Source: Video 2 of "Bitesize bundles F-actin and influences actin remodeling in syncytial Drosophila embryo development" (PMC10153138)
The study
The authors deplete Btsz, a Synaptotagmin-like protein, from early Drosophila embryos by maternal RNAi and ask what it does at the syncytial stage, when many nuclei divide in one shared cytoplasm. At this stage actin forms caps above the nuclei, and pseudo-cleavage furrows of actin and membrane form between neighbouring caps.

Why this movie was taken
To follow actin in living embryos, probably during nuclear cycle 12. Left panel: control RNAi; right panel: Btsz RNAi. Both are top-down views in greyscale; the signal is mCherry::MoesinABD, a live actin marker. The printed clock (read as min:s) runs from 00:00 to 04:26 over 20 frames, about 14 s apart. The scale bar is unlabelled; bars in the matching figure are 10 µm.

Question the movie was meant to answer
How do the actin outlines around and between nuclei behave over time in Btsz-depleted embryos compared with controls?

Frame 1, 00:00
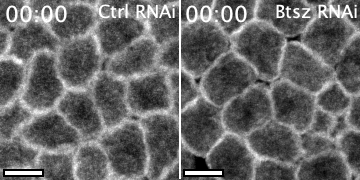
The embryo here is a syncytium: its nuclei lie just beneath one continuous plasma membrane and share a cytoplasm. Each cycle, Arp2/3- and formin-built actin organises caps above the nuclei. As the caps expand and meet, the membrane between them folds inward into pseudo-cleavage furrows, which keep neighbouring spindles apart and then retract as mitosis ends. The Moesin actin-binding domain marks F-actin, with a weaker cytoplasmic haze from unbound probe. Maternal RNAi has depleted Btsz, and the movie asks whether the furrow network still forms, holds and disassembles normally.

Both embryos already have actin-rich borders enclosing dimmer domains, so Btsz depletion has not abolished cortical compartmentalisation. Control borders are broad, soft and mostly continuous. In the Btsz-depleted embryo many are thinner and crisper, and several junctions where domains meet open into dark gaps. These gaps lack even the cytoplasmic haze, so they are probably extracellular fluid between separated, rounded membrane domains rather than actin-poor cytoplasm. A cluster of undersized domains also suggests uneven cap spacing. Differences in focal depth or cycle phase could produce some of this contrast, and without a nuclear marker one frame cannot fix the mitotic stage.

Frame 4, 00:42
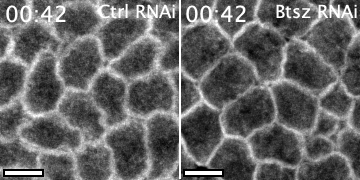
In the Btsz-depleted embryo, neighbouring membrane domains are coming into contact and closing the gaps between them. The fluid-like gaps shrink over 42 s, and the largest is almost gone, leaving actin borders that meet at tight junctions. Several undersized domains also gain clearer, more continuous outlines, although the smallest is being narrowed by its neighbours. Actin-driven expansion of the caps probably pushes neighbours together, bringing the membranes into close apposition as furrows form. A focal plane sinking from the grooves between domed caps into the furrows below would look much the same.

The gaps are transient, and a small control gap also closes, so they are not by themselves a depletion defect. Control domains keep their neighbours, but some borders become wavier, suggesting a slack or locally remodelling actin-membrane cortex. Neither embryo shows network breakdown, so at this stage Btsz-depleted furrows can still assemble and join up; whether they stay intact is untested.

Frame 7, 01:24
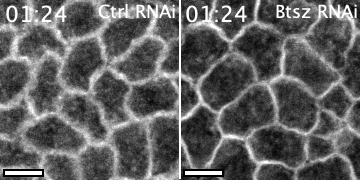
Neighbouring domains in the control embryo are pressing on and reshaping one another, so its actin network is holding together but not rigid. One elongated domain loses about a tenth of its area and its sides buckle inward, while the domain on one side swells against it; the one below hardly changes. Bulging on one side of a shared border matched by indentation on the other suggests unequal pressure or cortical tension between neighbours, probably driven by cap expansion or actomyosin remodelling. A focus shift alone would not easily produce such local, reciprocal changes. The borders stay broad and unbroken.

In the Btsz-depleted embryo, the large domains barely change shape, their borders stay thin and smooth, and the remaining gaps have mostly closed. The undersized domains do not all survive. The smallest, roughly 3 µm across at first if the bar is 10 µm, narrows to a dark point by 01:10 and is gone from this plane by 01:24, its borders closing onto one another, while the rest become more angular as they pack together. Expanding neighbours may have squeezed it off the surface, or it may have sunk below the focal plane. The large compartments persist without much Btsz, but their straighter borders do not by themselves show higher tension, since tension was not measured and cycle phase may differ.

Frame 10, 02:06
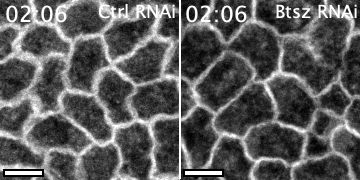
The Btsz-depleted embryo is locally losing the actin barrier between two large neighbouring domains. Their long shared border, continuous at 01:24, blurs and dims by 01:38, then breaks up. By 02:06 an actin-rich stub projects from one end and stops short, leaving the two domains open to each other in this plane. Most other borders stay sharp, so a general focus shift or synchronous end-of-mitosis retraction is unlikely. One that does not lies beside the breach: the lower part of the border on the far side of the same pair thins almost to nothing at 01:38 and is only partly stronger by 02:06. A local tilt therefore remains possible, as does a patch of weak cortex shared by both borders, and the marker cannot show whether furrow membrane persists without F-actin or at another depth.

The large compartments assemble without much Btsz, but at least one border now fails. Btsz can bundle actin filaments in vitro, so its loss may leave furrow actin poorly crosslinked or poorly anchored to membrane.

Control domains keep bending into one another, yet their borders sharpen and stay closed, so deformation alone does not break a furrow.

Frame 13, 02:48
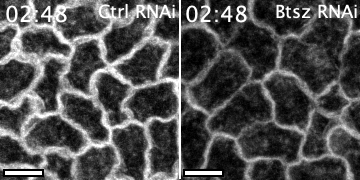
The Btsz-depleted embryo is losing actin barriers at more than one site. The stub between the two large domains detaches into an isolated patch by 02:34 and is only a diffuse smudge by 02:48, so the domains now share one outline. Below them, the border separating two undersized domains fades and they become one elongated compartment, the second loss from that cluster after its smallest member closed by 01:24. A few other borders dim or blur, including one near the top that was strong at 01:24, while some nearby ones stay continuous. The thin border beside the first breach instead regains signal, so a weak border does not always go on to open. Furrow actin is probably disassembling faster than it is replaced or stabilised at selected sites. Focus drift or bleaching may add to the general dimming but would not easily erase selected borders.

Control borders stay closed and stand out more against darker interiors, even as some fold into hooks. Actin may be concentrating in the furrows as caps thin, though a deeper focal plane could look similar.

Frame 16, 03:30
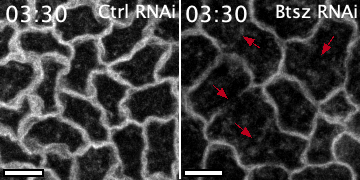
The Btsz-depleted embryo now loses two adjoining barriers in succession, opening three large compartments into one in this plane. The lower border, thin but continuous at 02:48, blurs into a diffuse band by 03:02 and is gone by 03:16. The oblique border above it thins, then breaks in the middle by 03:30, leaving stubs at both junctions. A third, already faint border near the top also disappears. The authors' arrows mark these losses and the earlier one.

At 02:48 the failing borders were already among the weakest, while thicker neighbours around the central domain survive, so a furrow may fail once its actin falls below some threshold. Border actin dims by about a fifth in both embryos over these 42 s, so a general decline cannot explain selective openings in one of them. Fading largely in place, without obvious recoil, favours actin loss or furrow retraction over tearing, although the depleted cortex also stretches by roughly a tenth in area and could be pulling weak borders thin. Losses at several orientations weaken the tilt explanation, though furrow membrane may still persist unseen.

Control furrows stay closed despite further folding and denting by neighbours, and their field does not stretch, so intact furrows tolerate considerable distortion.

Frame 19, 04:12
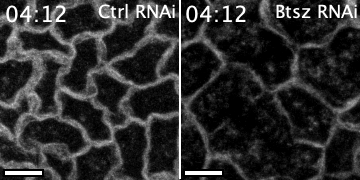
The Btsz-depleted embryo keeps losing furrow actin, and the failure now reaches the central domain, whose thicker borders had survived at 03:30. Its border with the merged compartment thins progressively through 03:58, then fades at its lower corner by 04:12, leaving that corner open in this plane. Initial thickness therefore only delayed loss here. Thinning before opening still fits net actin disassembly better than sudden tearing. The free-ended stubs persist but weaken, and the earlier gaps do not reseal. Actin speckles stand out inside the domains and may be residual or newly assembled cap actin.

The whole depleted cortex in view also stretches, by about a fifth in area and mostly along one axis, while the control stretches by only about 5%. This is not peculiar to the merged compartment, so lost barriers need not be its cause. A control embryo in the paper's companion movie stretches along its length by a similar amount when its actin is weakest, so the depleted embryo is probably passing through late mitosis, when lengthening spindles may push the cortex outward.

Border actin falls by more than a quarter in both embryos. In that companion movie it dims and then recovers, so a mitotic decline is more likely than bleaching; furrow regression is known to accompany return of actin to the caps in anaphase (PMC4359736). Control furrows fold into tighter hooks and loops, yet every compartment in clear view stays closed.

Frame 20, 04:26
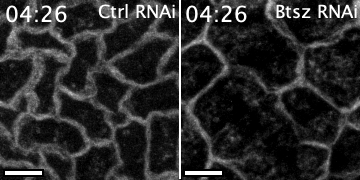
The Btsz-depleted embryo keeps dismantling the furrow network's weakest parts while its remaining furrows hold. The central domain's border with the merged compartment fades further toward its lower end, so the corner stays open and the border below the central domain now ends freely. The stubs inside the merged compartment fade to faint streaks among diffuse speckle. Surrounding borders stay continuous, and the strong ones are about a tenth brighter than at 04:12, so bleaching cannot explain the losses; cortical actin may be starting to return. The whole field stretches a further 5%.

Control furrows dim by nearly a fifth and their field begins to stretch, but they stay closed, even where tightly folded. One embryo brightening as the other dims suggests that the control is at an earlier phase. Its border actin also peaked later, near 02:34 rather than 01:52.

Over this movie, Btsz-depleted furrows join up and then selectively lose actin, and the clear openings do not reseal, whereas the control network deforms without opening. The first opening began before the depleted embryo's general dimming and strong stretch, which points to a defect in furrow maintenance, probably through poorly stabilised or anchored F-actin. The latest openings are harder to interpret because the control may not yet have reached that phase. One embryo per condition, without nuclear or membrane markers, cannot establish the mechanism.

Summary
In the syncytial embryo, actin caps organise the cortex above each nucleus, and pseudo-cleavage furrows between caps keep neighbouring spindles apart. At 00:00 both embryos have actin-lined compartments. By 01:24 the Btsz-depleted embryo has closed most of the fluid-like gaps between its domains, so furrow assembly and joining still work, although its smallest domain has closed up and vanished from view. The control network deforms as neighbours press into one another. Its furrows stand out most strongly around 02:34–02:48, fold into hooks and dim to about half by 04:26, but stay closed wherever they are clear.

The depleted network begins to fail around 01:38–02:06, when one long border fades and breaks. By 02:48 that pair of domains shares one outline, and two undersized domains have joined. Between 03:02 and 03:30 two adjoining borders fail in succession, opening three domains together. From 03:58 to 04:26 the central domain's border also opens at one corner. None of these openings reseals, although one border beside the first breach thins and recovers. As the losses spread, the whole depleted cortex stretches, probably as part of late mitosis. Furrow actin is probably lost faster than it is replaced, because it is poorly crosslinked or anchored.

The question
Control actin outlines bend, fold and change intensity but remain continuous: the number of closed compartments in view hardly changes, whereas in the depleted embryo it falls to about half. Btsz-depleted outlines form and join, then selected borders thin, fade and open while nearby borders persist. Comparing 01:24 with 02:48 and 03:30 shows this best, and 04:26 shows that the openings persist.

The movie answers the descriptive question clearly for these two embryos, but the cause only partly. It points to defective furrow maintenance rather than absent assembly. The depleted embryo appears to run at least 40 s ahead, since its border actin peaks at 01:52 and the control's at 02:34. The openings up to 02:48 came before the strong stretch and are the most telling; later ones may partly reflect normal end-of-mitosis weakening that the control has not reached. One embryo per condition, no nuclear or membrane marker, and a single visible plane also leave open membrane surviving without actin, and any effect on spindles or nuclei.

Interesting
1. Control furrows become wavy and hooked, while depleted furrows stay smoother even before they break (01:24–02:48). Btsz loss may alter cortical tension or the amount of furrow membrane. The difference is clear here, its cause uncertain. Laser ablation and a membrane marker in phase-matched embryos would test it.

2. Depleted borders often thin before opening, and adjoining borders can fail in succession. Furrows may need a minimum actin density, and one loss or the cortical stretch may strain the next, although the fading without obvious recoil favours disassembly. One thin border recovered, so thinness alone does not decide. My confidence is moderate for a threshold and low for spreading failure. Tracking actin in every border, with FRAP and local furrow ablation, would separate these.

3. The depleted embryo starts with a cluster of undersized domains; the smallest vanishes and two others later join. They could reflect earlier division errors or caps organised by free centrosomes. In the paper's nuclear movie, another Btsz-depleted embryo has small nuclei among large ones, and these leave the imaged layer over several minutes, so domains over defective, sinking nuclei are plausible. Confidence is low to moderate, since no nuclei are marked here. Histone and actin imaged together from the preceding cycle would show their origin.

